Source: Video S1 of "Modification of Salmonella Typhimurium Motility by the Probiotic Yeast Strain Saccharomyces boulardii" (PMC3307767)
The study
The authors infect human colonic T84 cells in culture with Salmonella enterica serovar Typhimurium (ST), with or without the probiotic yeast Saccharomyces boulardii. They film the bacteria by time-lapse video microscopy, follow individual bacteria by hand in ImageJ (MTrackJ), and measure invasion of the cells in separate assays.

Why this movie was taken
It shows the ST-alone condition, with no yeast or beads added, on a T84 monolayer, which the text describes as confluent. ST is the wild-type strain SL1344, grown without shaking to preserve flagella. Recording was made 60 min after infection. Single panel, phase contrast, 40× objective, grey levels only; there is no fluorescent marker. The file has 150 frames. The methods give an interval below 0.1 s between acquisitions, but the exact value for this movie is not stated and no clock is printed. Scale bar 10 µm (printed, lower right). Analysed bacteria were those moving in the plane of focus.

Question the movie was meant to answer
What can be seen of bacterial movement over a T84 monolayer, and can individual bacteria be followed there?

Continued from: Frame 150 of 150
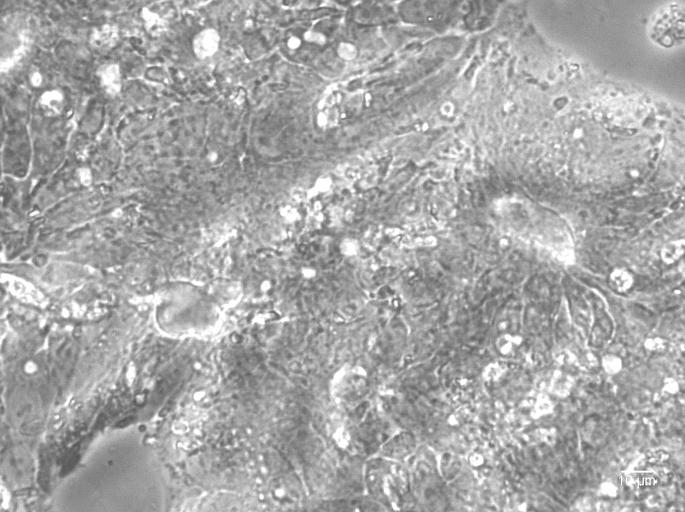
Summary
Flagellated *Salmonella* swim over a human T84 epithelium that, over 150 frames and under about 15 s, keeps its borders, gaps, vacuoles and most granules in place. Swimmers cross both cell-free gaps and the cells themselves on straight or curved paths, mostly at about 1-3.5 µm per frame, so at least about 10-35 µm/s. One runs into a rod held at a cell edge, then crosses the lower gap and turns end-on at frame 40 (frames 20-43). It probably lingers at the field's edge and runs again by frame 69. Another leaves the rounded cell, loops and returns to it (frames 77-90). A third stops at the lower gap's edge (frames 113-130) and takes off (frames 131-133). In other work, swimming near the surface with stops at obstacles is how *Salmonella* samples host cells before docking [PMC3406100]. A refractile body on the sheet rolls about 4 µm (frames 63-69). No ruffling or entry is visible.

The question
Yes: movement is plain and individuals can be followed. A conservative count gives about 30 tracks of at least six frames and about 9 µm net, none of which survive when the frame order is shuffled. Roughly half lie at least partly over the cells, where texture makes them faint, so this is an undercount. Passive drift does not explain them. Headings oppose each other in the same frames (frames 50-69, 117-124, 140-147), while shadows of suspended bodies drift only about 0.2 µm per frame. In the same study's movie of the non-motile strain M913, which lacks flagella, bodies shift only about 1 µm over ten frames, against 10-30 µm for most swimmers here. Absolute speeds are minima because the interval is unstated. Without a yeast condition no effect of yeast can be judged, and docking cannot be separated from stopping.

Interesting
1. One bacterium halts at a cell edge for some 17 frames, then leaves fast (frames 113-133). The stop and take-off are clear. Whether adhesins, the cell's raised edge or a pause of the flagella caused it is unknown. Adhesin and secretion mutants, and labelled flagella, would test this.

2. Some bodies stay while others swim: a rod at the dark cell's edge, visible at the start (frame 1 to about 67) and with a mark at the same site later; a dark spot on the rounded cell's rim for all 150 frames; and the slow rod of frames 98-150, which arrives moving and ends nearly still. They may be docked, tethered or no longer motile bacteria. The persistence is sure, the identity less so for the rim spot. Longer imaging of fluorescent bacteria would tell.

3. The refractile body turns and rolls just after a small body appears beside it (frames 57-69). A bacterium nudging debris or a shed vesicle is a guess. A later rod reaches it without moving it (frame 96). Fluorescent *Salmonella* and the non-motile mutant would test it.

4. The rounded cell's interior changes while its outline shifts by only about 0.4 µm. Slight rocking explains part of this; granules moving in a swollen or dying cell, or bacteria over it, are alternatives. A viability dye and uninfected controls would distinguish them.

